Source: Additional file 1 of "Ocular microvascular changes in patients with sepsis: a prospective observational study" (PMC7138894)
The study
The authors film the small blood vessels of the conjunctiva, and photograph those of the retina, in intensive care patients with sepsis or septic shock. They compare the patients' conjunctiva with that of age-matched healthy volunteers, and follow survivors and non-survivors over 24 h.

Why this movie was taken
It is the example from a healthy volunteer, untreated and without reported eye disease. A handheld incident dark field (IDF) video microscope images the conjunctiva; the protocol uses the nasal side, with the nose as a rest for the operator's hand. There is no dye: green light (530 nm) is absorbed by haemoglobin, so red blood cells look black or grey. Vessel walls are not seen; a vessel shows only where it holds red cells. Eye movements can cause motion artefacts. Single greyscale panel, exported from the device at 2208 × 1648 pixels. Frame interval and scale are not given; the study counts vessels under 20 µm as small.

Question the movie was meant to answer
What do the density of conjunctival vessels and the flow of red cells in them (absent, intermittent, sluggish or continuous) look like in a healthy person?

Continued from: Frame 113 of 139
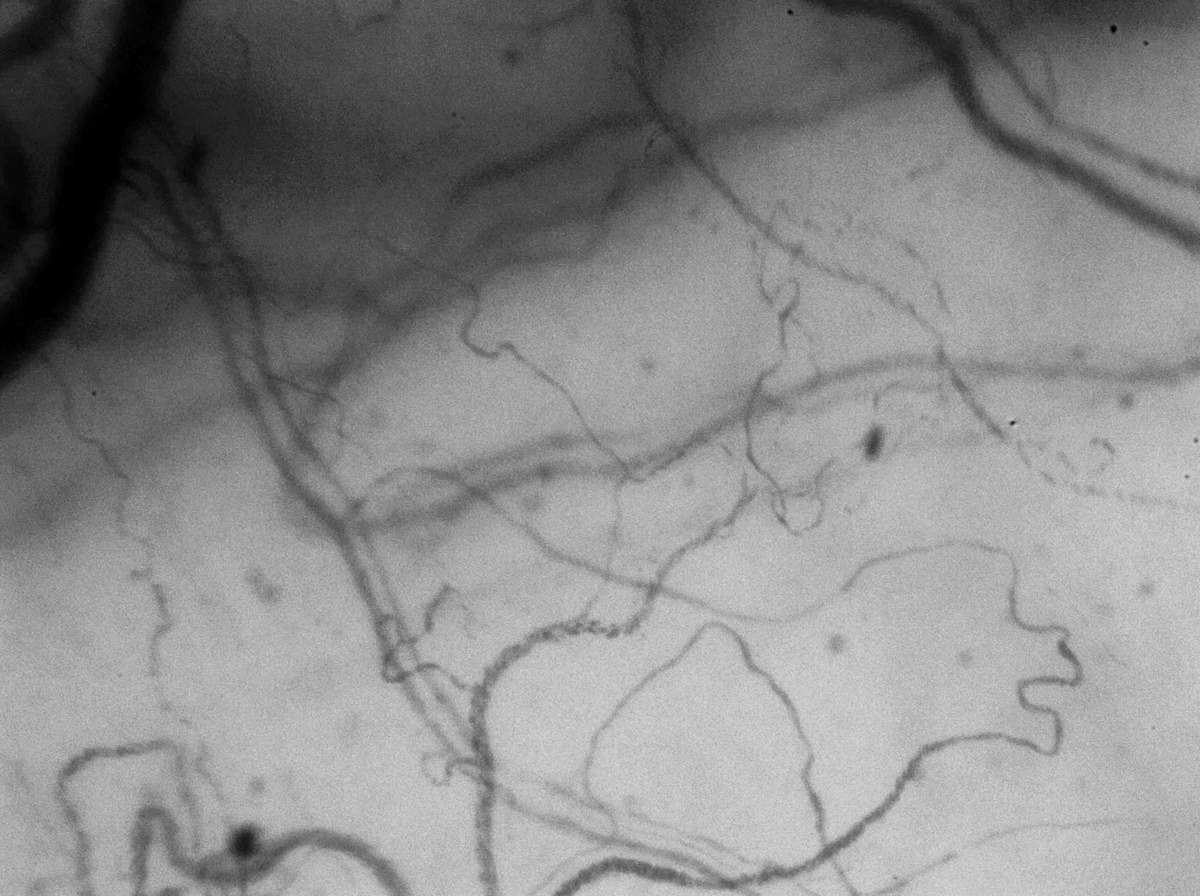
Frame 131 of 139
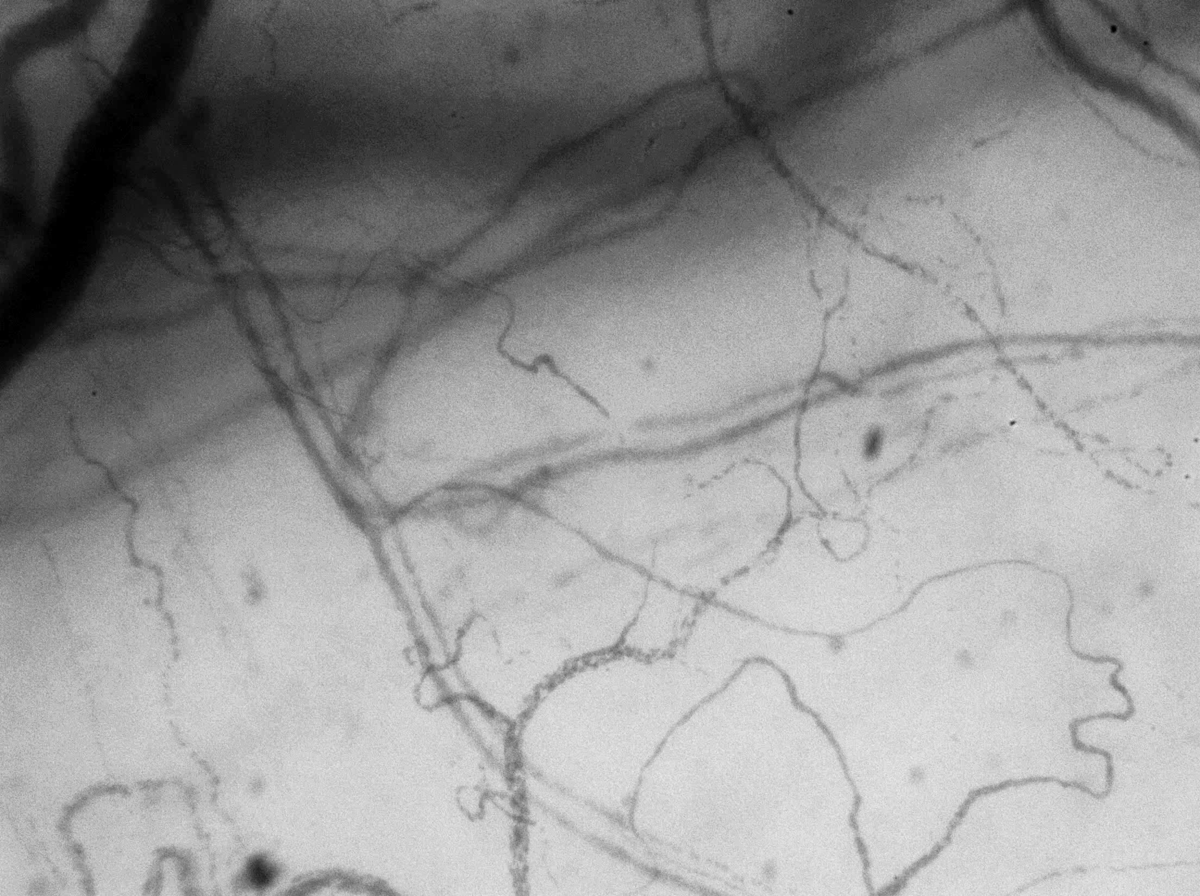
Red cells make repeated deliveries through the hooked vessel while the conjunctiva is dragged back and forth. A gap opens below the hook, one train crosses it and divides at the fork, filling both the fine link and the arch, and another follows. By the end, the new train leaving the hook is dense with a plasma gap ahead, while preceding cells lie in the link's lower end, where it meets the grainy branch. The branch's upstream part is again sparse and beaded, so its supply fluctuates, although sharper focus exaggerates the grain.

The coil's outlet darkens into a continuous column reaching this branch as successive compact groups pass through the coil, again supporting drainage into a collecting venule. The winding vessel still carries a sparse, beaded column down its last stretch.

Repeated abrupt slides, probably from eye movement, bring deeper vessels in and out of focus and carry the collecting trunk out of view. The wide band's sharp bend separates from the paired vessels, strengthening the crossing interpretation, and a plasma gap in its thinner column moves toward that bend. The far-side loop remains continuous, and no vessel shows lasting arrest.

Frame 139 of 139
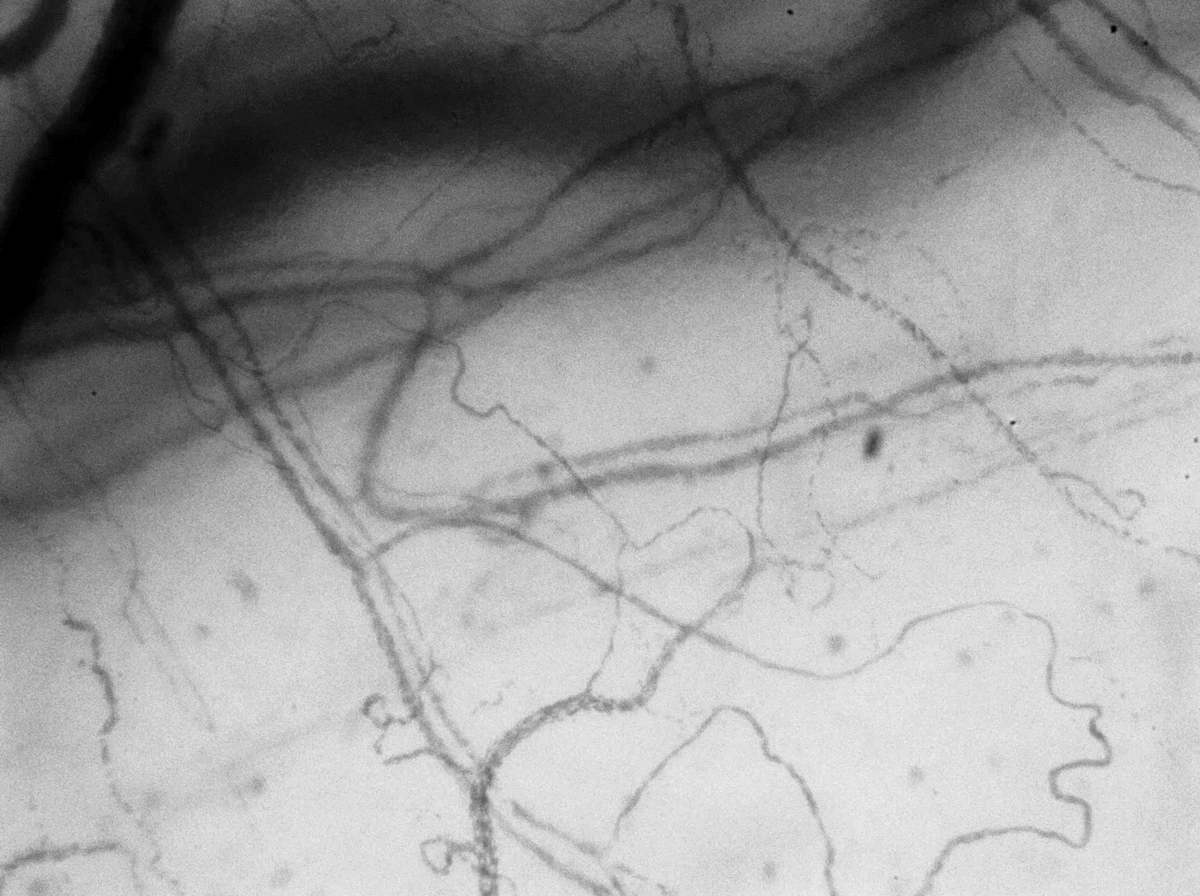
The hooked vessel completes its clearest delivery yet, showing red cells being shared at a branch point. The dense train first crosses the plasma gap to the fork and sends a few cells into the arch. The arch then fills, and the fine link becomes continuous down to the grainy branch. Its beaded upstream part also closes up, as expected if both routes feed it. This directly supports branch-point partitioning here, though its cause upstream remains a guess.

The conjunctiva slides early on, probably with an eye movement, and most of the tortuous tributary leaves the view by the end, as the trunk already had. The wide deep band's bend sharpens and clears the paired vessels, confirming a crossing. The winding vessel still carries a compact train with sparser cells around it, while the far-side loop stays continuous.

Over the movie, this healthy network stays well filled. Larger columns persist and small vessels receive cells in pulses, at very different speeds, without lasting arrest; the deep thin column's early near-stop lasted only a few frames. A brief gap or pause should therefore not be read as stopped flow.

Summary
The conjunctival microcirculation carries red cells through fine branching vessels into larger collecting vessels, and haemoglobin absorption makes those cells visible. The network was already well filled at frame 1. In frames 3–31, plasma gaps passed down the winding vessel toward the tortuous tributary and were refilled. Gaps also crossed the far-side loop repeatedly toward the trunk (3–21, 67–70, 74–86, 86–106), supporting the trunk's role as a collecting venule. Cells entered that loop from an arching branch of a paired vessel, which behaves like an arteriole. Cells left the coil for the grainy branch repeatedly (31–38, 58–67, 113–131). The hooked vessel delivered successive trains to that branch, dividing at its fork between the fine link and the arch (3–21, 31–38, 113–131, 131–139). A dense train ran down the grainy branch itself toward the trunk (40–58).

Meanwhile the conjunctiva slid, stretched and compressed over deeper tissue (1–3, 38–40, 86–88), probably through eye movement or probe drag. Filling persisted through these slides; the trunk left the view during 113–131. The frame interval is not given, so these times are frame numbers only.

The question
The movie answers the question partly. Density looks rich: fine vessels, coils and branches are visible throughout (frames 1, 31, 88, 139). The clip carries no scale. With the pixel size usual for this camera format (PMC12765483), the fine columns are about 8–13 µm wide and the trunk about 40 µm, so most vessels would count as small; density was not measured.

Small-vessel flow persists with uneven cell delivery, at very different speeds. On that scale, plasma gaps or dense trains advance about 13–25 µm per frame in the winding vessel, 35–40 µm in the grainy branch and 90–160 µm in the far-side loop. At the camera's usual 25 frames per second, these would be roughly 0.3–0.6, 0.9 and 2–4 mm/s, against a mean of 0.49 mm/s in healthy conjunctival venules (PMC6451216). One thin deep column almost stopped for about six frames before moving on (3–21), but I saw no lasting arrest. So flow is mostly continuous with a passing cell supply that fluctuates, and at least one vessel flows stop-and-go. Cells in the trunk could not be tracked, so continuous flow there is inferred. Slides and focus changes limit scoring, and one volunteer cannot define the healthy range.

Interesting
1. Red cells arrive in trains and divide at the hooked vessel's fork (31–38, 131–139), and a paired vessel loses cells below a branch that stays filled (40–58). This could reflect cell partitioning at branch points or upstream changes in arteriolar tone; the deep column's near-stop (3–21) suggests that flow itself can also vary. I am sure of the pulses but unsure of their cause. Tracking cells in parent and daughter vessels at a known frame rate, with a plasma tracer, would separate these.

2. Venular columns look grainy even in a healthy person (1, 31, 88). The grains could be small aggregates formed at low shear, or merely loose packing; confidence is low because focus changes the texture. Focus-locked, short-exposure imaging with measured velocity and blood aggregability would test this.

3. Conjunctival vessels slide over deeper ones without visibly losing their filling (38–40, 86–88, 106–113). Loose attachment probably protects perfusion during gaze; vessel tortuosity may add slack, but the serpentine bends largely kept their shape. I am confident of the sliding, not its function. Controlled gaze shifts, tracking vessel length and flow in both layers, would test it.

